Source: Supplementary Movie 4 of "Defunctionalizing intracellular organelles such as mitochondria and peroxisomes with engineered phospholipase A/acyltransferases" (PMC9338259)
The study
The authors build a tool from a human phospholipid-cutting enzyme, PLAAT3, that can be brought to a chosen organelle in living cells by adding a drug, and test what it does to that organelle. 18TM is a shortened, catalytically active PLAAT3.

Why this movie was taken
It is part of the tests of mitochondrial function. COS-7 cells were transfected with YFP-FKBP-18TM (yellow) and CFP-FRB-MoA (cyan), an anchor on the mitochondrial outer membrane. Rapamycin (100 nM) makes FKBP and FRB bind each other, so it is meant to bring 18TM to the anchor; it was added at about 9 min. TMRE (red, 35 nM), a dye whose signal reports mitochondrial membrane potential, was applied before imaging. Live fluorescence microscopy. Panels: top left YFP-FKBP-18TM, top middle TMRE, top right CFP-FRB-MoA, bottom left an overlay with the clock; the rest is blank. The clock runs from 0.2 to 108.2 min over 37 frames, about 3 min apart if evenly spaced. Scale bar 10 µm.

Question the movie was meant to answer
Does the mitochondrial membrane potential, read from TMRE, change or stay the same after rapamycin is added, and if it changes, when and where?

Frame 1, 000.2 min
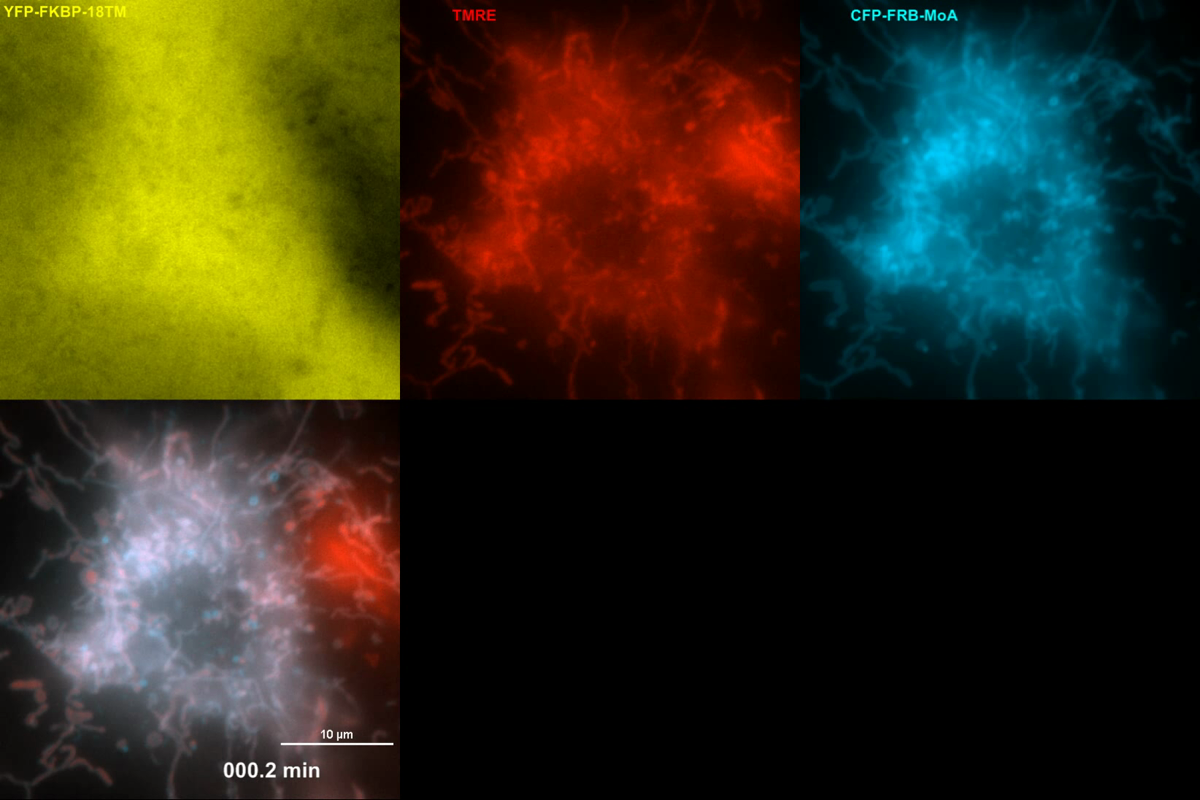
Mitochondria in this COS-7 cell are energised and form a tubular network before any enzyme is sent to them. Their respiratory chain normally pumps protons out across the inner membrane, and the resulting voltage, negative inside, drives ATP synthesis and protein import. TMRE, a permeant cation, accumulates in the matrix according to that voltage. Here it fills threads that crowd around the nucleus and extend singly into the thin periphery, and CFP-FRB-MoA on the outer membrane marks the same threads. A few anchor-bearing dots carry little TMRE, so they may be weakly polarised mitochondria or anchor located elsewhere.

YFP-FKBP-18TM is spread through the cell and, if anything, slightly weaker where mitochondria lie, as expected for a soluble enzyme that is kept out of the organelles and not yet tethered to them. PLAAT3 cleaves acyl chains from phospholipids. Once rapamycin joins FKBP to FRB, 18TM should act on the outer membrane, and the test is whether the inner-membrane voltage survives.

A neighbouring cell at the edge has strong TMRE but almost no anchor, so it is probably untransfected. It offers a useful internal control: a loss of TMRE caused by recruited 18TM should spare it, whereas bleaching, dye loss or a general effect of rapamycin should dim both cells.

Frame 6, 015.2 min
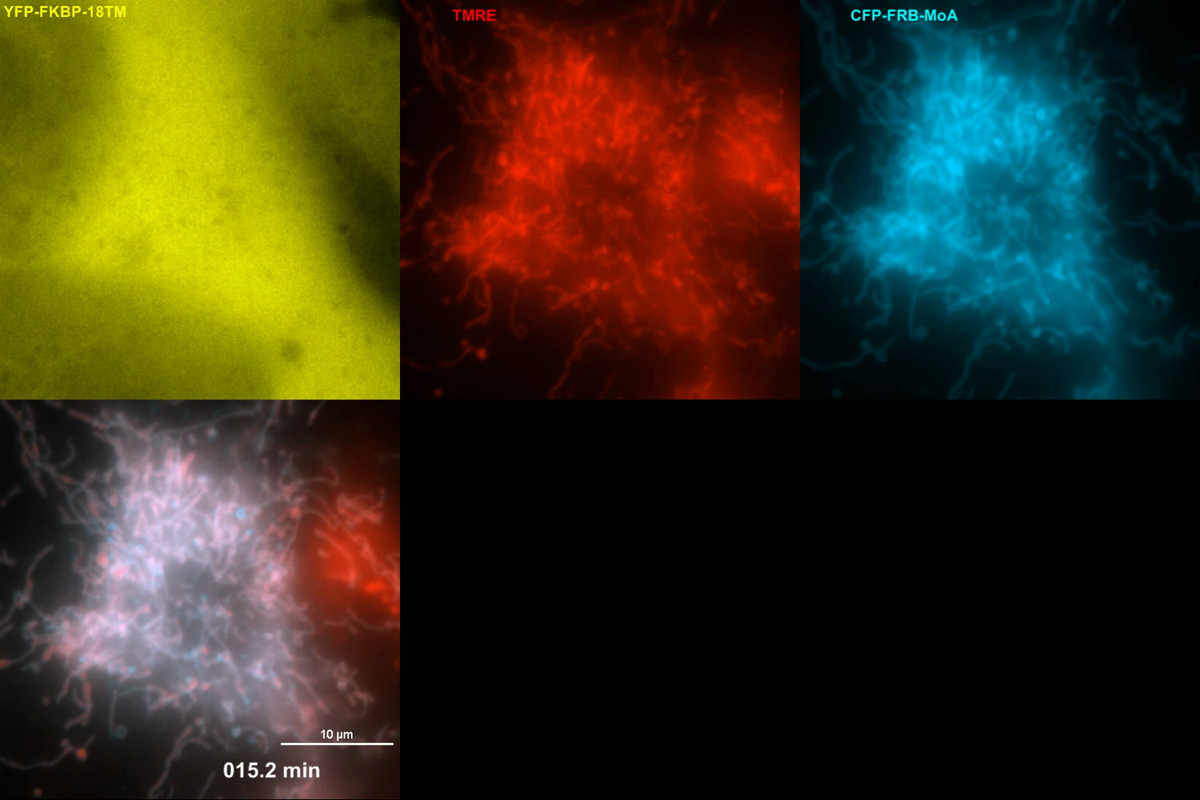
18TM is just beginning to reach the mitochondria, and they keep their membrane potential through these first six minutes after rapamycin. Before the addition YFP-FKBP-18TM is slightly depleted where mitochondria lie. By about 12 min that shadow has faded, and by 15 min the fine 18TM pattern weakly follows CFP-FRB-MoA, first in the thin periphery where a faint thread can be picked out. Most of the enzyme is still diffuse, so this is only an early test of 18TM. In another FKBP–FRB system rerouting to mitochondria was visible within seconds of rapamycin (PMC2845799). The slower appearance here may reflect drug entry or mixing, or a large unbound pool hiding the bound fraction.

TMRE still fills nearly all the anchor-marked threads, with no loss before or after the addition, and the neighbouring cell stays bright too. Rapamycin itself therefore causes no rapid depolarisation here. The threads shift and bend between time points, probably through transport along microtubules, yet they remain long tubules rather than fragments, some with a bulbous tip. They look somewhat more distinct around the nucleus now, which a focus change could explain, so I would not read it as fusion or a rise in potential.

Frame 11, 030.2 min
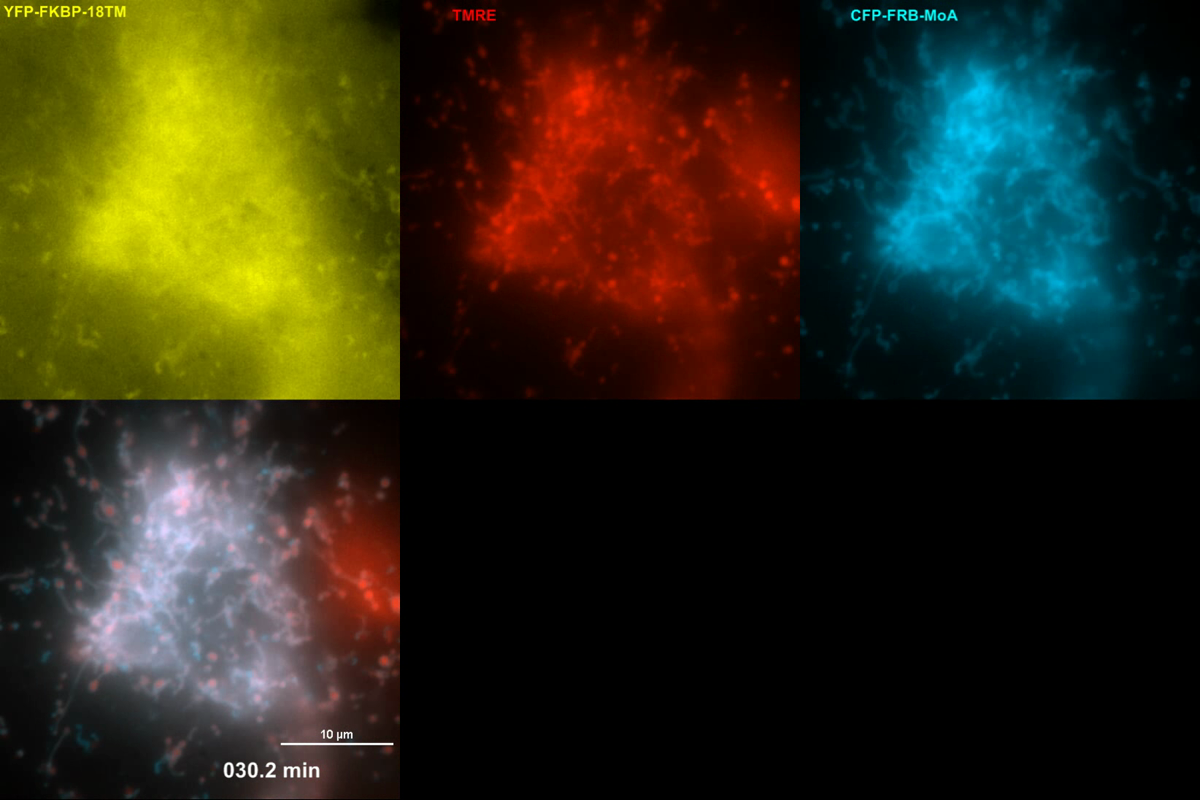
18TM accumulates on the mitochondria, and the peripheral network beads and breaks up over the same minutes. YFP-FKBP-18TM shows as distinct threads outside the crowded centre by about 21 min and becomes clearer on anchor-marked mitochondria by 30 min, although much stays diffuse. From about 18 min TMRE gathers into swellings along and at the ends of peripheral tubules. Some become strings of separate TMRE beads inside an anchor-marked outer membrane that still looks continuous, which suggests that the matrix is divided or squeezed into pockets before the outer membrane parts. The longer peripheral mitochondria shorten from about 5 µm at 15 min to under 3 µm by 30 min, while the perinuclear mass remains more thread-like. Lipid cleavage may alter membrane curvature, or trigger fission or block fusion; light stress is a less specific alternative.

Membrane potential is not lost wholesale: about 85% of peripheral anchor-marked spots still carry TMRE at 30 min, as does nearly all of the centre. Some curled fragments and thin threads carry anchor and 18TM with little TMRE. They may be locally depolarised, or be stretches of outer membrane from which the matrix has withdrawn into a nearby bead. The neighbouring cell keeps strong TMRE, which argues against general dye loss, although beads overlap its edge, so its mitochondrial shape is a poor control.

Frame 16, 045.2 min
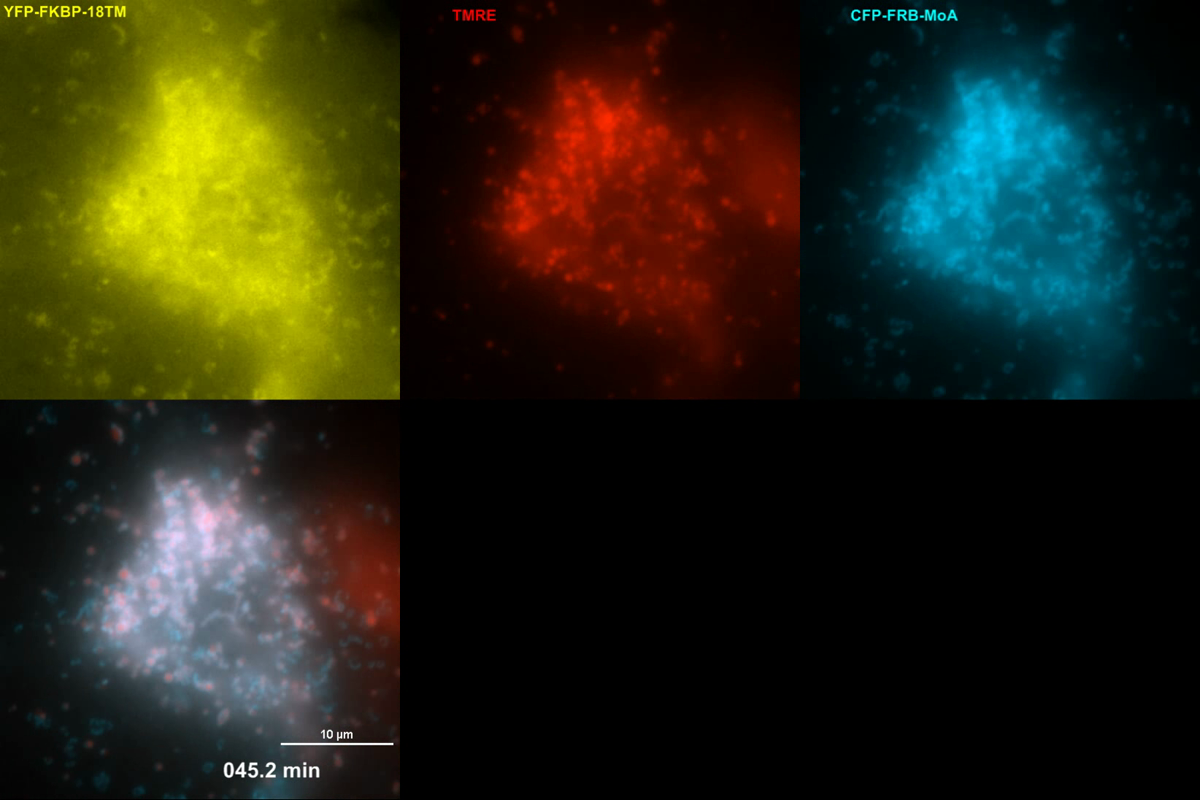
Fragmentation now spreads to the perinuclear mitochondria, and loss of membrane potential follows piece by piece. Around the nucleus TMRE is already beaded at about 33 min, while the anchor-marked outer membrane stays thread-like until about 39 min and resolves into beads, small rings and short curls by 42–45 min. As in the periphery, the matrix compartment seems to divide before the outer membrane does. 18TM stands out more clearly on these fragments, consistent with continuing recruitment.

About 70% of peripheral anchor-marked spots still hold TMRE at 39 min, but only about half do at 45 min. Others at the lower side of the perinuclear mass also keep anchor and 18TM with little dye. Fragments nearby, and the densest cluster, stay polarised. Visible break-up therefore precedes most of the depolarisation. Once separated, each mitochondrion must sustain its own voltage; lysophospholipids and fatty acids released by 18TM could perhaps make its inner membrane leaky.

The neighbouring cell is now blurred and looks dimmer, which weakens it as a control. Display brightness seems to be fitted to each time point, so this dimming cannot be read as dye loss; differences between adjacent fragments at one time are the safer evidence.

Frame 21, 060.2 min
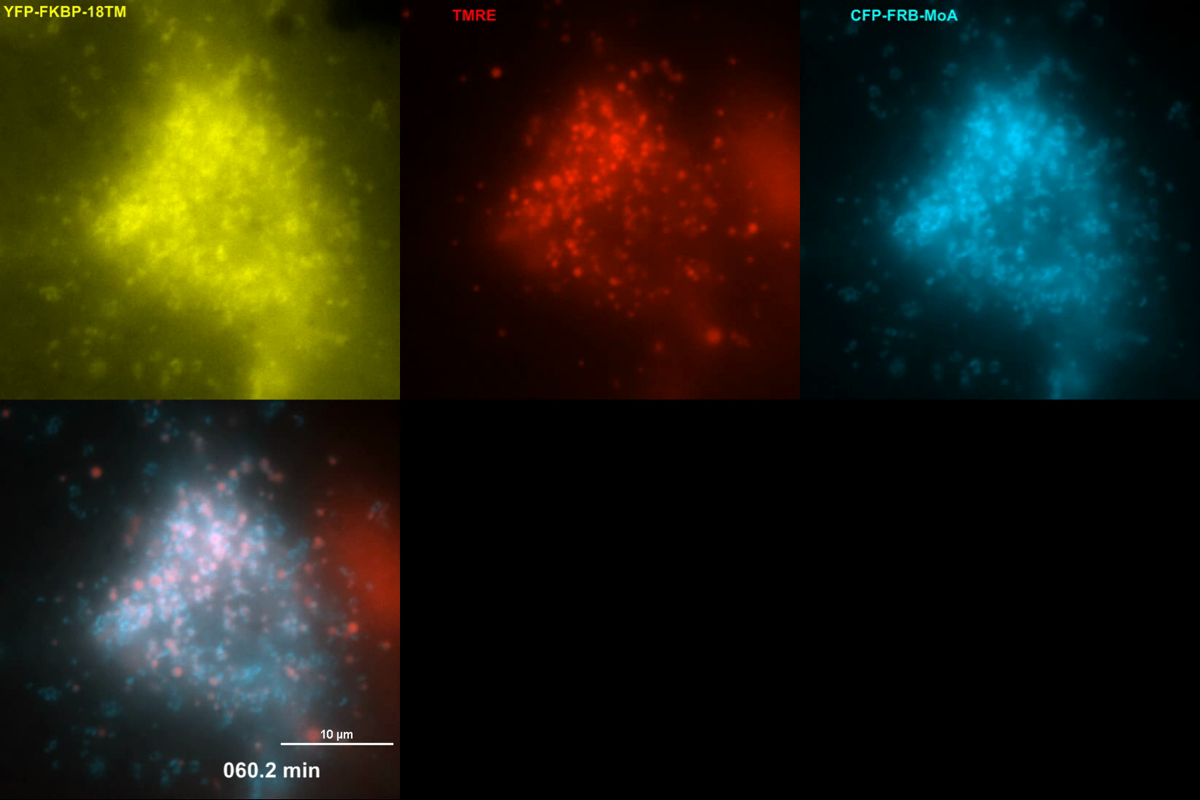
Depolarisation now covers most of the periphery and advances into the perinuclear mass, and mitochondria appear to lose their voltage individually rather than all fading together. Between 45 and 60 min the share of peripheral anchor-marked spots with TMRE falls from about half to under a quarter, while about two thirds of perinuclear ones still carry it. TMRE drops out of much of the lower side of the perinuclear mass and, from about 51 min, of the lateral corner that was still strongly polarised at 45 min. CFP-FRB-MoA and 18TM remain in all these places, so the mitochondria are still there without their potential. The survivors are compact, round beads, mostly in the upper perinuclear cluster, with a few isolated ones outside it.

Many depolarised fragments look like curls or small rings in the anchor signal, shapes that began to appear earlier while most still held dye. Some rings enclose a TMRE bead. A rounded mitochondrion marked only on its outer membrane looks like a ring, so rounding or swelling probably explains many of them better than a tubule closing on itself. Loss of voltage alone need not make them. Survivors may have received less 18TM or have stronger proton pumping, which is a guess. The neighbouring cell keeps its TMRE glow and now outshines the 18TM-bearing cell, arguing against complete dye loss, and bleaching would not spare single beads beside dark ones.

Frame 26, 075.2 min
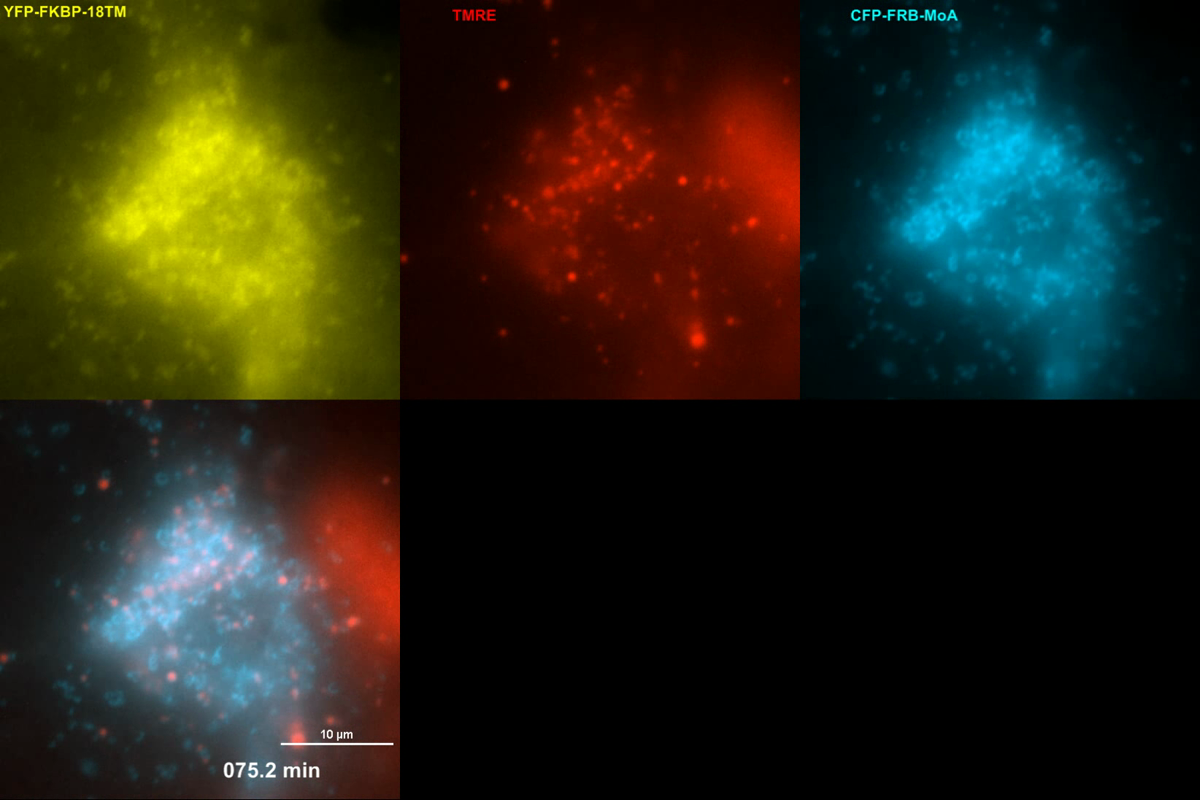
Mitochondria in the last polarised stronghold, the upper perinuclear cluster, now lose their potential too. TMRE beads stay densely packed there until about 66 min, then thin out and shrink through 75 min, leaving a sparse band along the nuclear border and scattered beads elsewhere. About half of the perinuclear anchor-marked spots still carry dye, down from two thirds at 60 min. CFP-FRB-MoA and 18TM persist throughout the cluster, and many anchor-marked fragments resolve as small rings with empty-looking centres. The outer membrane therefore outlasts the voltage; swollen or curled mitochondria would both look like this.

Some of the brightest isolated TMRE beads look almost free of anchor in the overlay. One of them, followed since about 48 min, nevertheless sits in a faint ring of anchor and 18TM, so it is probably a mitochondrion of this cell. Such beads may have received less enzyme, or may be matrix still sealed by its inner membrane with little outer membrane left around it. The large spot near the lower extension could belong to another cell or not be a mitochondrion.

The 18TM-bearing cell falls from about 0.8 to 0.5 of its neighbour's TMRE signal within the same images. The neighbour's apparent brightening may only reflect display brightness fitted to each time point, but the widening gap makes a loss specific to the 18TM-bearing cell more convincing, though blur still hides the neighbour's mitochondria.

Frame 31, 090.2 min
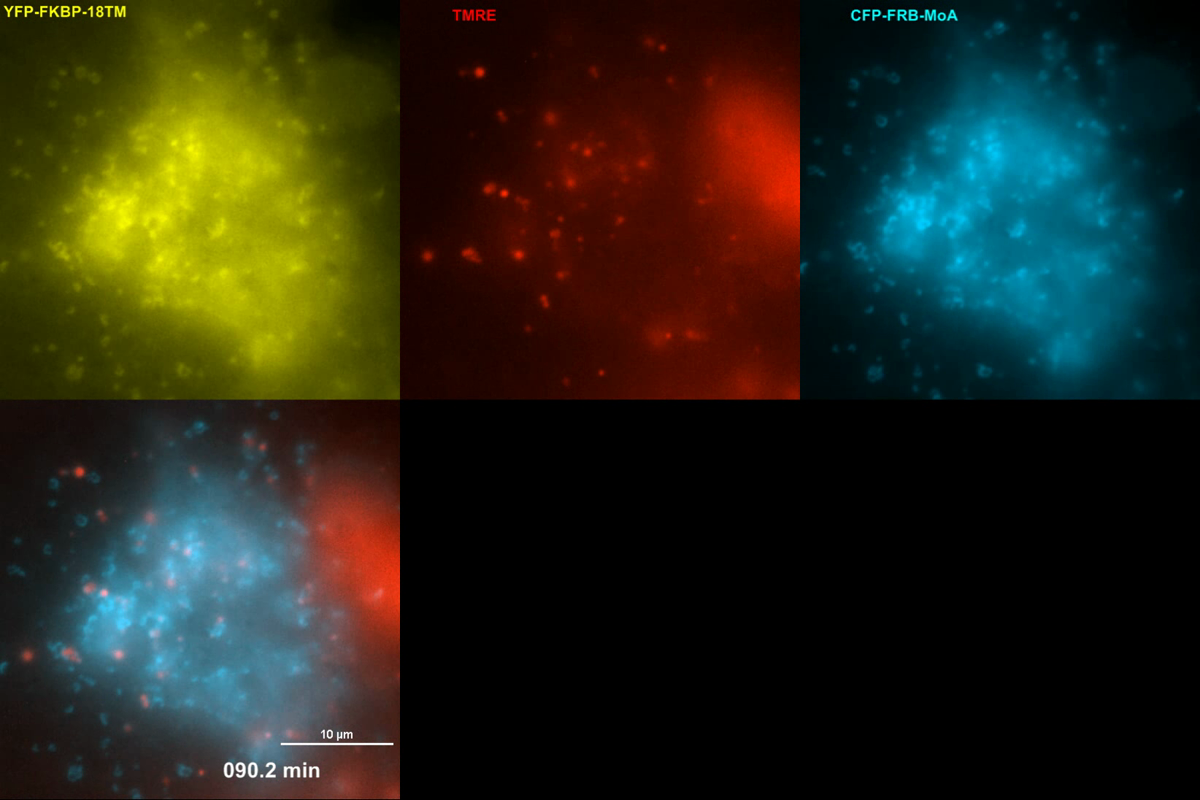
Mitochondria in the 18TM-bearing cell continue to lose their membrane potential, and the loss now empties much of the upper perinuclear cluster. TMRE beads are still numerous there at 78 min, then thin out and dim between 81 and 87 min, leaving scattered survivors. Over these 15 minutes the TMRE beads within the perinuclear mass halve in number, from about 60 to 30, and about a third of its anchor-marked spots still carry dye. The mass also loosens and blurs as the cell perhaps thickens or the focus shifts, which could hide some beads. Sharp anchor- and 18TM-marked clumps at the lateral corner and above the nucleus nevertheless carry little TMRE, so focus cannot explain the whole loss.

Several bright TMRE beads stand out beside the lateral corner by 87–90 min, some with little anchor. They have probably moved or come into focus; repolarisation is possible but not shown.

Peripheral fragments remain as distinct rings and curls, so depolarised mitochondria have not been cleared. The neighbouring cell stays bright, and the 18TM-bearing cell now has under 0.4 of its TMRE signal, still favouring a cell-specific loss. The large spot near the lower extension vanishes by 81 min, so its identity remains doubtful.

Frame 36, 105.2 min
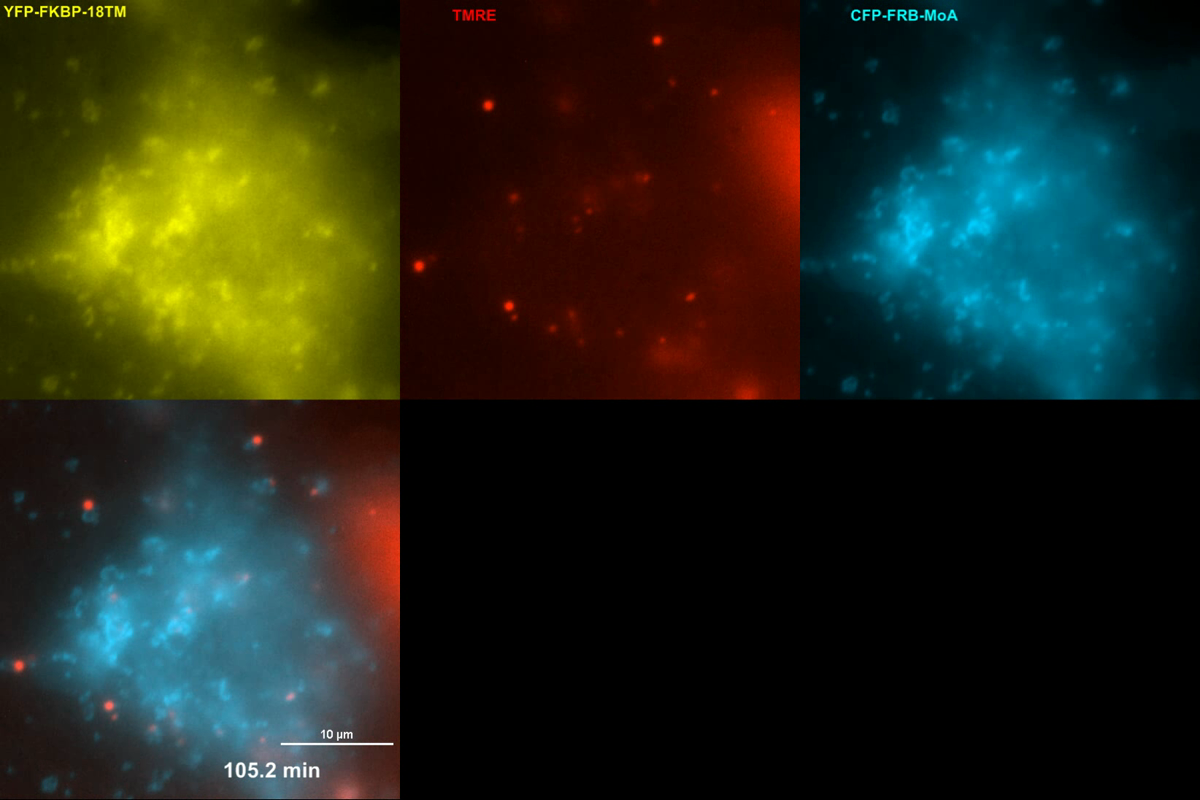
Mitochondria in the 18TM-bearing cell are now mostly depolarised, and the last losses come gradually. TMRE beads beside the lateral corner and in the upper perinuclear cluster are still fairly numerous at 93 min, then dwindle by 99 min, leaving a few faint specks among the anchor-marked clumps. Fewer than a fifth of the anchor-marked spots, near the nucleus or away from it, still carry TMRE. No TMRE returns to those clumps, so the beads that stood out near the corner at 90 min were not the start of a recovery.

The brightest survivors are isolated round beads with weak but detectable CFP-FRB-MoA, well below that of depolarised fragments, so they probably belong to this cell. Their 18TM signal is closer to that of the depolarised fragments, so a smaller enzyme dose is not a clear explanation for their survival. Rings and curls still carry 18TM and anchor, so the outer membrane remains, although fewer lie in the periphery, perhaps through retraction or focus.

The neighbouring cell's TMRE glow shrinks toward the edge but stays bright, so the loss remains largely cell-specific. Without an inactive enzyme here, the movie alone cannot separate lipid cleavage from tethering itself. In a companion movie of this study, a lipase-dead full-length PLAAT3 reached the same anchor and left the mitochondria tubular, which favours cleavage for the shape change but does not report voltage.

